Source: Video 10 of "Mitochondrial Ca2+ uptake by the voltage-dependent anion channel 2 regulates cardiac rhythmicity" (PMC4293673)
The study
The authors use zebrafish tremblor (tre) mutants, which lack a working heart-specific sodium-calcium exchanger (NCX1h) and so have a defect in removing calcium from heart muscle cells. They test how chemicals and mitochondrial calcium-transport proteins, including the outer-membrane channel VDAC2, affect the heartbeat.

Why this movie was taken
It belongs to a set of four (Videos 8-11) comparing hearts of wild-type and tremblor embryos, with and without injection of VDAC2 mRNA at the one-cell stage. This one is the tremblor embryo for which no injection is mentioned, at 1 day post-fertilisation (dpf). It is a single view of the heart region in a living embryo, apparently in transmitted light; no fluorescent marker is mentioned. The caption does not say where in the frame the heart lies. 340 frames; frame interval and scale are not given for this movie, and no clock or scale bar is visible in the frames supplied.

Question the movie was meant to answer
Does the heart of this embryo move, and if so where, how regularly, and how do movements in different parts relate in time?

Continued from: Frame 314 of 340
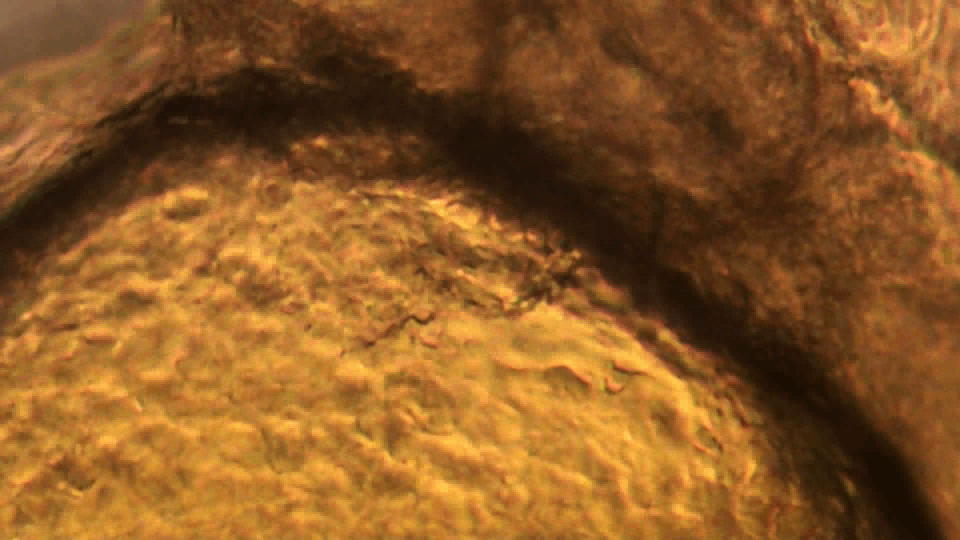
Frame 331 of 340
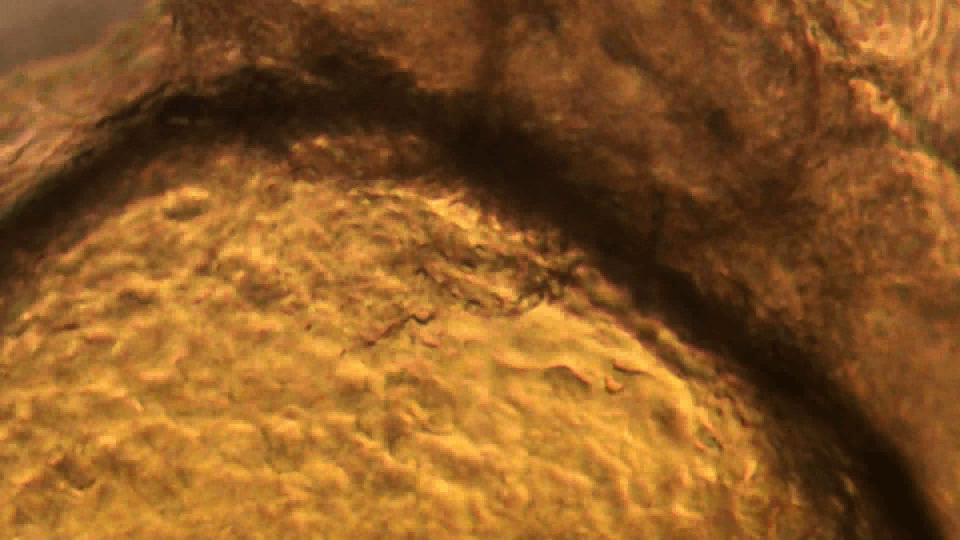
The end of the creased patch becomes active again while the middle barely takes part. The end keeps its oblique crease to about frame 320; from about frame 323 to 331 it loses that clean line and becomes a lower, softer clump. The lower fold toward the middle stays a beaded line and the upper one stays patchy, with only a slight shift near frame 328. The strip makes small twitches near frame 322 toward the crest and near frame 326 closer to the patch. The wavy crease and yolk granules hold almost still, and no wave crosses the region.

If this is heart wall, the cardiomyocytes at the end are probably activating without recruiting those in the middle. Uneven calcium recovery without NCX1h could leave the middle unresponsive, but calcium is not imaged. The small strip twitches come near the same time, yet the folds lying between the strip and the end stay quiet, so excitation passing through them would be hard to explain. Independent local firing fits better, and passive folding is not excluded.

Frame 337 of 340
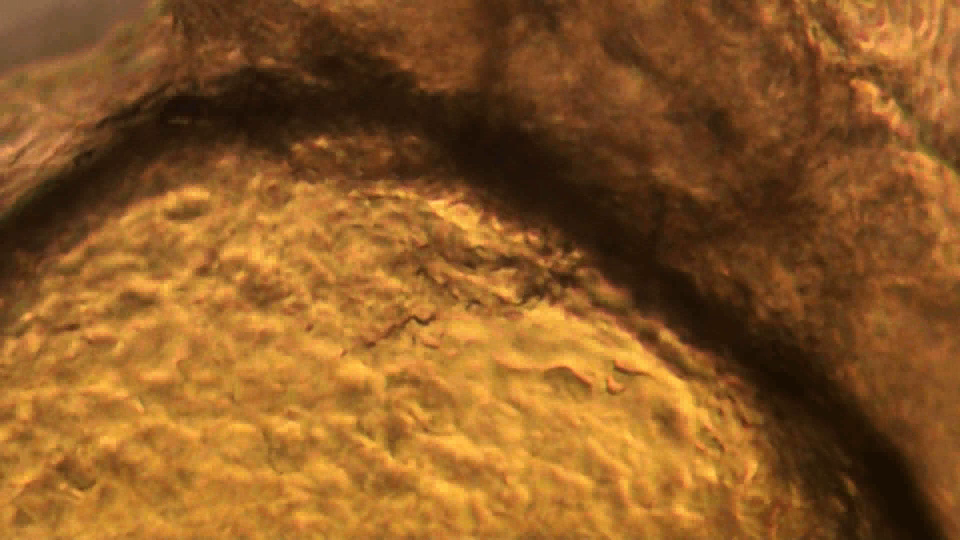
The end of the creased patch keeps changing and the folds shift within a few frames, while the whole embryo begins to slip slightly. By frames 333-334, before the slip is appreciable, the upper fold darkens toward the end and the lower fold breaks into spots. The end then becomes softer and more ragged, changing three times as much as the yolk. Yolk and head now move a little together, so from here small changes in the folds cannot all be credited to the heart. No wave crosses the region.

If this is heart wall, some cardiomyocytes are probably active again at the end and in the adjoining folds, which weakens my frame 331 suggestion that the middle was unresponsive. The shape differs from those of frames 222, 241 and 301, so this is not the same group returning to one state. Uneven calcium recovery without NCX1h could produce such shifting local activity. The slip appears in tissue well away from the heart, so it is probably movement of the embryo or stage.

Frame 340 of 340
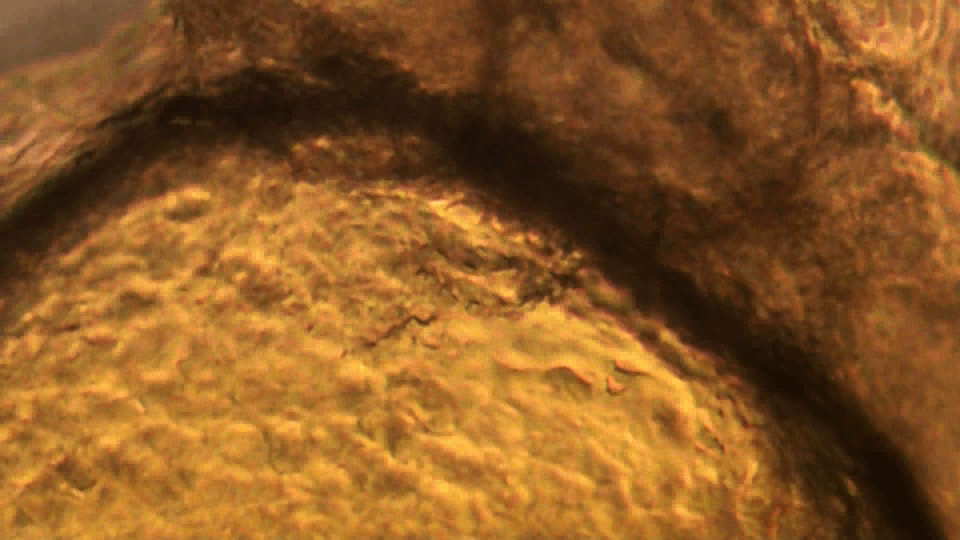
The creased patch largely holds the state it reached at frame 337, so the movie ends without a full return stroke. The upper fold stays dark and the lower one broken, and the whole embryo continues to slip slightly, so the smallest changes cannot be assigned to the heart.

Over the whole movie, two adjoining tissues move repeatedly: the creased patch and the strip running from it toward the yolk's crest. Their twitches are brief, usually reverse, and come at uneven intervals. The folds and end sometimes move together, near frames 155 and 224, and often apart; the strip is only loosely related to either. If this is heart wall, small groups of cardiomyocytes are probably contracting and relaxing without a shared beat, which would pump little blood. That fits other work, in which individual tremblor cardiomyocytes contract spontaneously but fail to coordinate [PMC8416314]. In the companion VDAC2-injected tremblor embryo, the heart in this position beats about every 24 frames with little variation, so the irregularity here belongs to the unrescued embryo. Calcium and voltage are not measured.

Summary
At 1 dpf, the heart tube normally beats because excitation spreads between cardiomyocytes, calcium rises and the myofilaments shorten; the cells must then clear calcium before the next beat. Without NCX1h, tremblor cardiomyocytes lose a main export route, and in other work they contract individually without coordinating [PMC8416314].

Here two adjoining tissues at the yolk's edge move from the first frames: a creased patch, and a thin strip running from it toward the yolk's crest. They are probably heart wall, because the companion hearts beat in the same position. The strip twitches repeatedly, most strongly near frames 36, 150, 164 and 273, each time for only a few frames. The patch's folds go out and back near frames 46, 87, 155, 206, 241, 254 and 301. Its folds and end share one shape near frames 100, 155 and 224. The yolk holds still until about frame 331, when the whole embryo slips slightly. Small groups of cardiomyocytes are probably contracting and relaxing locally, which would pump little blood; uneven calcium recovery is a likely cause, but calcium is not imaged.

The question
Yes, the probable heart moves, in the patch and the strip. It does not move regularly: twitches of any one part come on average every 19 to 34 frames, with a spread of roughly 30 to 50 percent of that mean. The exact counts depend on how small a twitch is counted. By contrast, the VDAC2-injected tremblor heart beats about every 24 frames and the VDAC2-injected wild type about every 22, mostly with only 2 to 7 percent variation; a tissue strip in the uninjected wild type repeats at roughly 25. Timing is shared mainly over short distances. The folds and the tip of the patch tend to move together but often separate, as at frames 88-96, 230-241 and 323-331. The strip has no fixed timing relative to the patch, and no contraction wave crosses both. This is uncoordinated local activity, as in fibrillation. The frame interval is unknown, so no rates in time can be given, and some passive tugging is possible.

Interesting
1. Cells can still relax. The folds return to a similar resting shape near frames 184, 213, 284 and 320, and brief twitches reverse within a few frames. Cardiomyocytes may use store pumps, the plasma-membrane calcium pump or mitochondria in place of NCX1h. Confidence is moderate. Calcium imaging while each route is blocked would test it.

2. Short-range conduction may survive within the strip. In one way of scoring, the part toward the crest was followed by the part nearer the patch within six frames in 11 of 17 twitches, against about 5 expected by chance, and the reverse order was not seen. Confidence is low, because other ways of scoring weaken the result. Voltage imaging with a cardiomyocyte marker such as *myl7*:GFP would test it.

3. The patch activates as a whole only sometimes. The same joint shape recurs at gaps of about 55 and 70 frames, while at other times only the folds or only the end move, suggesting intermittent coupling between fixed cell groups. Confidence is low to moderate, since a flexible sheet can fold unevenly. Blocking contraction while imaging calcium would remove passive tugging.

